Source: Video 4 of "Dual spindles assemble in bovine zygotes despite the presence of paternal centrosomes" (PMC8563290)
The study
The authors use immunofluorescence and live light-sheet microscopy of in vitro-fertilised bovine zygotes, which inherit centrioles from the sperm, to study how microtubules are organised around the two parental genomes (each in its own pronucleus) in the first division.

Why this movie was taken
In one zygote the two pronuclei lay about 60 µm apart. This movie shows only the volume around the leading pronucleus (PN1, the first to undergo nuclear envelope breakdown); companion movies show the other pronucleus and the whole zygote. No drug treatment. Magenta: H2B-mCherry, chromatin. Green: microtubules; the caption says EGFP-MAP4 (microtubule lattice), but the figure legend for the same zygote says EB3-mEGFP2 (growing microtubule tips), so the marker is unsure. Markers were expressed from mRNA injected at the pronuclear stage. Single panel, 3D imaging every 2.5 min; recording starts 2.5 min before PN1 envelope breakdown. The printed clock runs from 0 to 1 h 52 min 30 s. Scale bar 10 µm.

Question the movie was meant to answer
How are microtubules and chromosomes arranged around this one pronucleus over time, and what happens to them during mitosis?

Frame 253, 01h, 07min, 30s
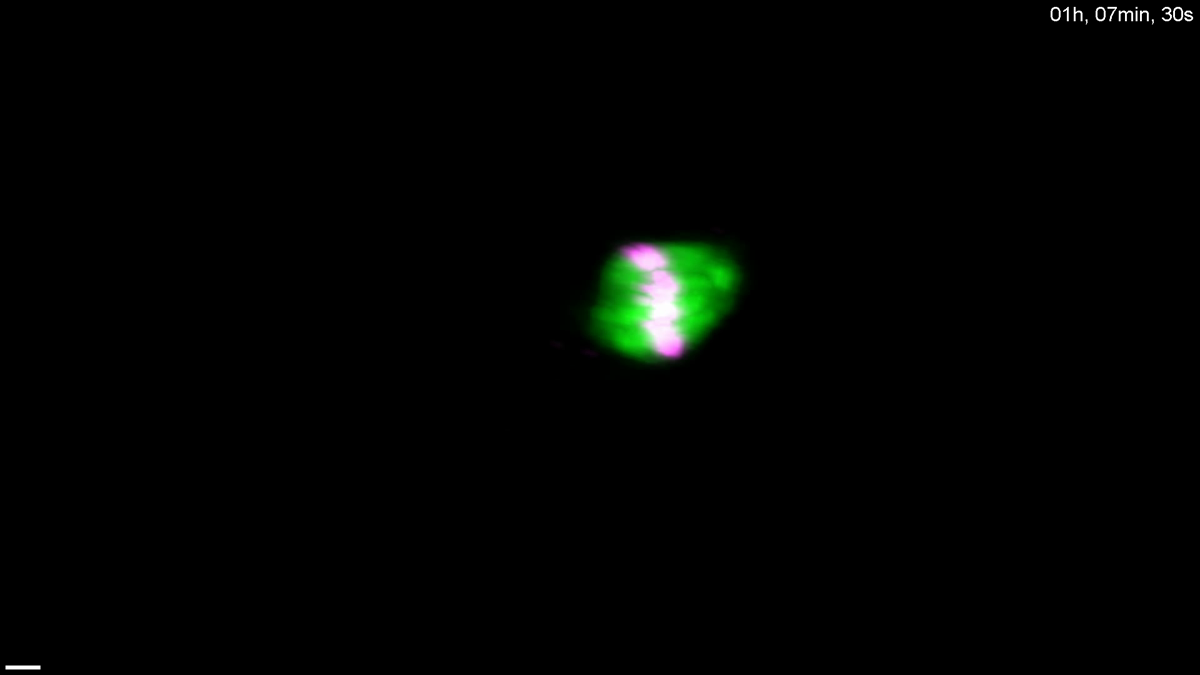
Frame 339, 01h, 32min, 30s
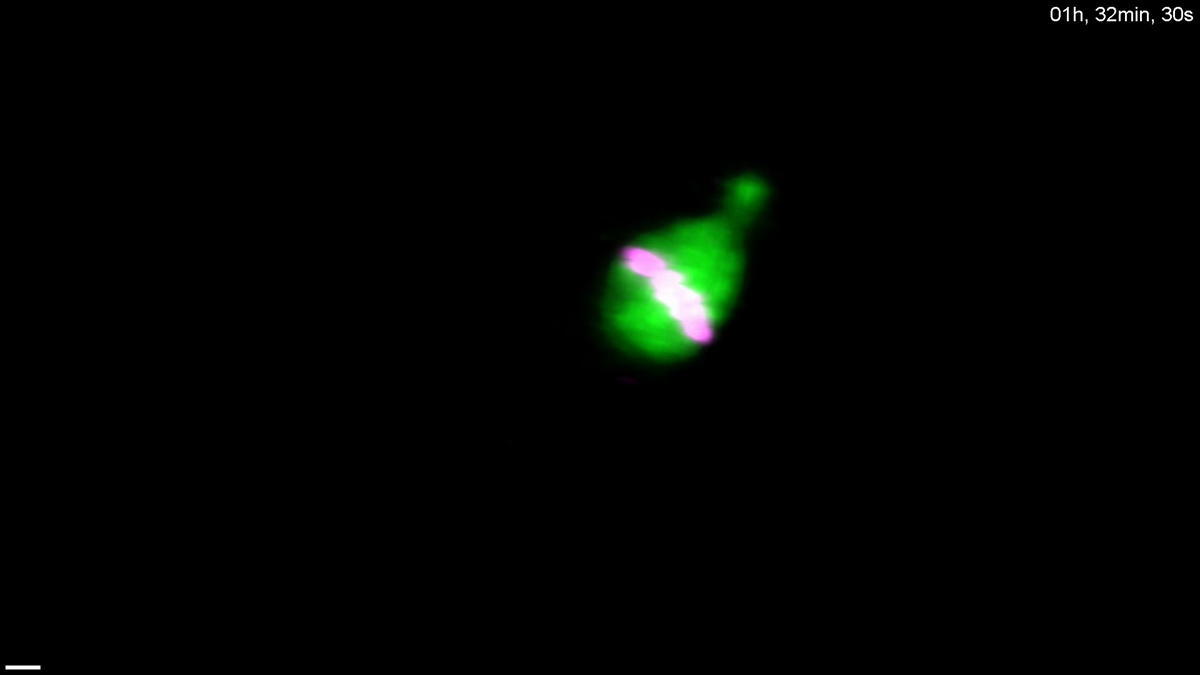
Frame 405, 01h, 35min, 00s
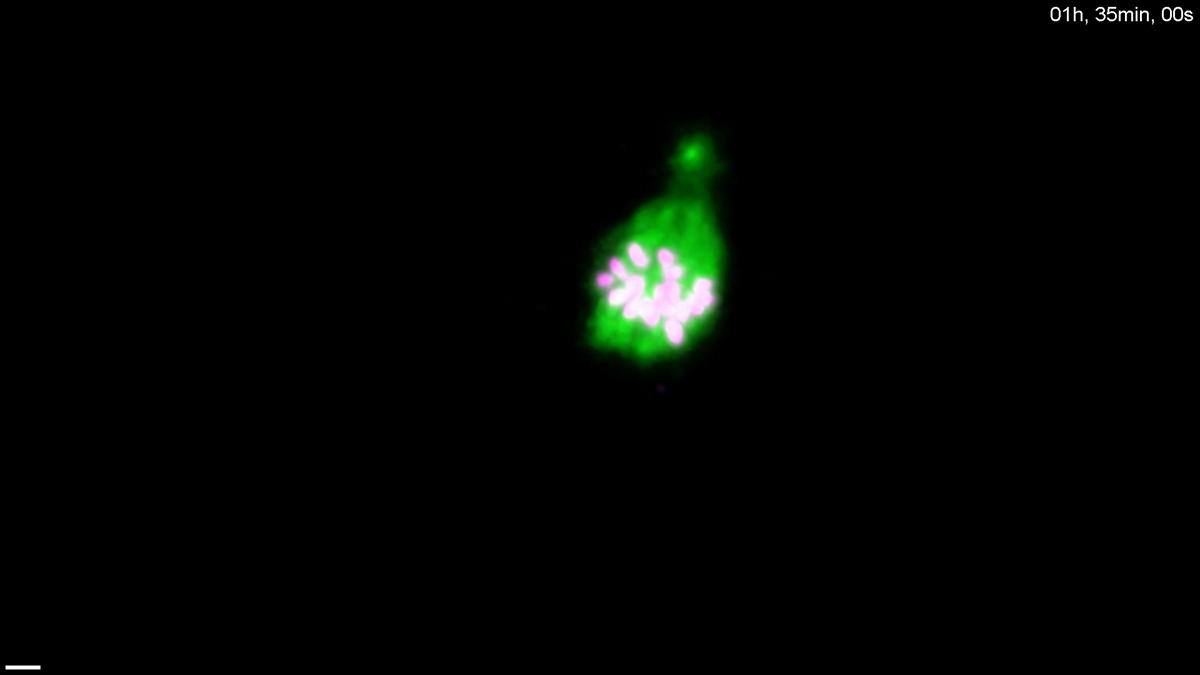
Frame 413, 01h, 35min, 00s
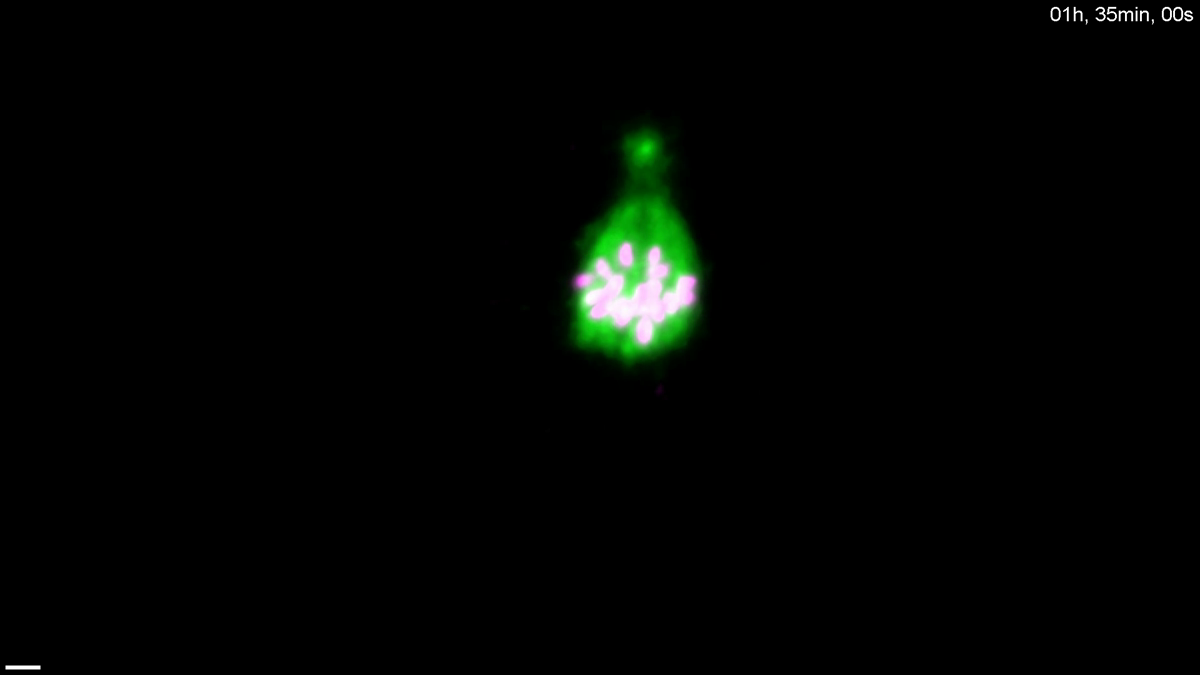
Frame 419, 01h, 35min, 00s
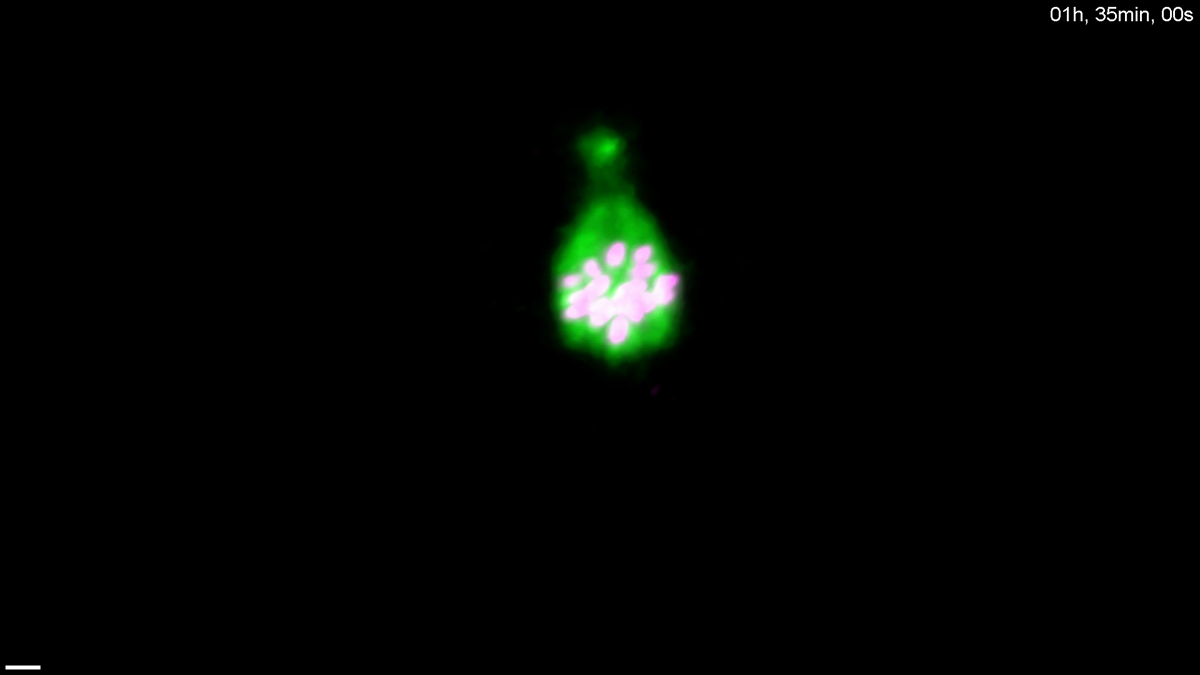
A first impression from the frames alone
The aster is first absorbed into the spindle end, then leaves it on a thin neck while the plate stays aligned. Seen in frames: by the printed bar the focus lies about 27 µm from the plate at 35 min, about 20 µm at 1 h 7.5 min (when it is almost lost in the barrel), about 25 µm at 1 h 12.5 min and about 38 µm by 1 h 32.5 min, joined to the body only by a narrow neck. The rotated views at 1 h 35 min confirm the gap. The body rounds up and keeps dense microtubules on both faces of the plate. Established: a spindle that depends on a centrosome at its pole would be expected to defocus or lose alignment when that centrosome is displaced. Inference: coupling to the centrosome changes during metaphase, and after assembly the centrosome is no longer needed to hold the plate. NuMA/dynein linkage may weaken, or outward pull may rise. The notes mention a similar separation in a zygote with adjoining pronuclei, so it may be general to this division.

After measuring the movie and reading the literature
Centrosome nears the spindle, then drifts off again
In one spindle of one cow zygote, the centrosome at one end came close to the spindle body during metaphase and then moved out again on a thin neck while the chromosomes stayed lined up; the gap is already in the source paper, but its closing and reopening over time is not.

First, the limits. The in-then-out sequence occurs in 1 of 3 scorable spindles, and the tests for cause (cutting the neck, inhibiting dynein or NuMA, a live centriole marker) cannot be run on these files.

In this zygote each of two distant spindles has a centrosome at one pole only. The first reader saw the bright focus at the PN1 spindle sink into the body and then leave on a neck. That is really there. Plate-to-focus distance falls from 96 px at 32.5 min to about 67 px at 60-67.5 min and rises to 127 px at 92.5 min; the neck thickens, then thins. Video 5, another view of the same spindle, gives 11.5, 7.3 and 11.3 µm, independent of threshold. Rotation confirms the gap. The reader's microns are about 2.5 times too large, judged by Video 5, Fig. 3C and Fig. S1H. 'Absorbed' is partly display gain. The plate stays aligned.

In Video 5 the whole spindle moves outward. Until about 67 min the plate moves further than the focus, so the body closes on it. Then the plate stalls about 11 µm from the cell's outline while the focus, 5-6 µm from it, moves on and the gap reopens. The spindle turns about 40 degrees with it. A loose but lasting tether fits this. Against a simple edge-capture story, the focus's projected distance from the edge increases again after 90 min.

The sister spindle (Video 3) shows its focus emerging without a return. A second zygote (Video 1) has both foci off the body from the first scored time. Video 2 cannot be judged. So a gap is seen in 3 of 3 scorable spindles, the sequence in one.

The movie does not show that the centrosome has become unnecessary, because it never fully disconnects before anaphase. Nothing here bears on NuMA or dynein.

The source paper already makes the main point: a section on weakly linked centrosomes, fixed gaps averaging 3.9 µm with wide scatter (Fig. S1F), and this same spindle near at +30 and separated at +82.5 min. It concludes centrosomes are not essential. It does not plot the gap over metaphase. Human zygotes show sperm tails shifting to the pole edge in late metaphase; centrosome detachment is known in somatic mutants.

Verdict: a real but modest temporal detail of a published phenomenon, from one spindle.

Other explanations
(a) Timed weakening of NuMA/dynein linkage (about 15%). For: the neck thins. Against: in Video 1 foci are off the body throughout the scored metaphase. No NuMA/dynein data.

(b) Rising outward pull on the aster (about 35%; compatible with the main explanation). For: in this zygote both spindles (2 of 2) move outward, centrosome side leading; PN1 focus-to-edge 19 to 5 µm, PN2 27 to 8 µm, pronuclear separation 53 to 78 µm. Against: no force test; cytoplasmic movement or spindle growth could carry the focus; PN1 focus-to-edge later increases again.

(c) Viewpoint or render artefact (about 5%). Against: Video 5's other view, threshold test, rotation.

(d) Display gain hiding the focus: true in part for 'absorbed' (total green 154 to 234 units from 32.5 to 67.5 min), but cannot change the distance.

(e) Non-centrosomal microtubule clump (about 7%). Against: labelled centrosome by the authors in Fig. 3C/S4E, present before envelope breakdown, and fixed distant monocentrosomal spindles carry Cep192/Nedd1 there. Not tested live.

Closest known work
PMC8563290 (source; opened) is nearest. Same: loose centrosome, metaphase gap, aligned bipolar spindle, same zygote. Left as new: the time course, i.e. approach then retreat, in 1 of 3 scorable spindles.

PMC11199590 (human zygotes; passages read). Same: in the last half of metaphase poles defocus and the sperm tail moves from the pole centre to its edge. Differs: pole defocusing and multinucleation; no approach-then-retreat in the passages read.

PMC4802056 (CEP215-HSET; passages read). Same: centrosome detachment or outward displacement; it also cites detachment in NuMA-deficient cells. Differs: mutant somatic cells.

PMC317275 (Drosophila spermatocytes; abstract opening only; not opened). Same: centrosomes held near the plasma membrane while noncentrosomal microtubules contribute to spindles. Differs: experimentally induced, meiosis.

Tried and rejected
Trusting the printed bar: rejected. Spindle tilt as cause of the dip: unlikely given the Video 5 view. Generality of the in-then-out sequence: looked for in Videos 1 and 3, not found. Threshold sensitivity: none that matters. Video 2: no focus resolvable. Automatic picks were unreliable and unused for Video 3 before about 30 min, for the main movie after anaphase onset and for one Video 5 value (frame 93). Video 1 was measured only after its 20 min rotation, so an early approach there is not excluded. True 3D distance was not solved: the render axis is not vertical and perspective is unknown. Searches found no report of the sequence; weak evidence of absence.

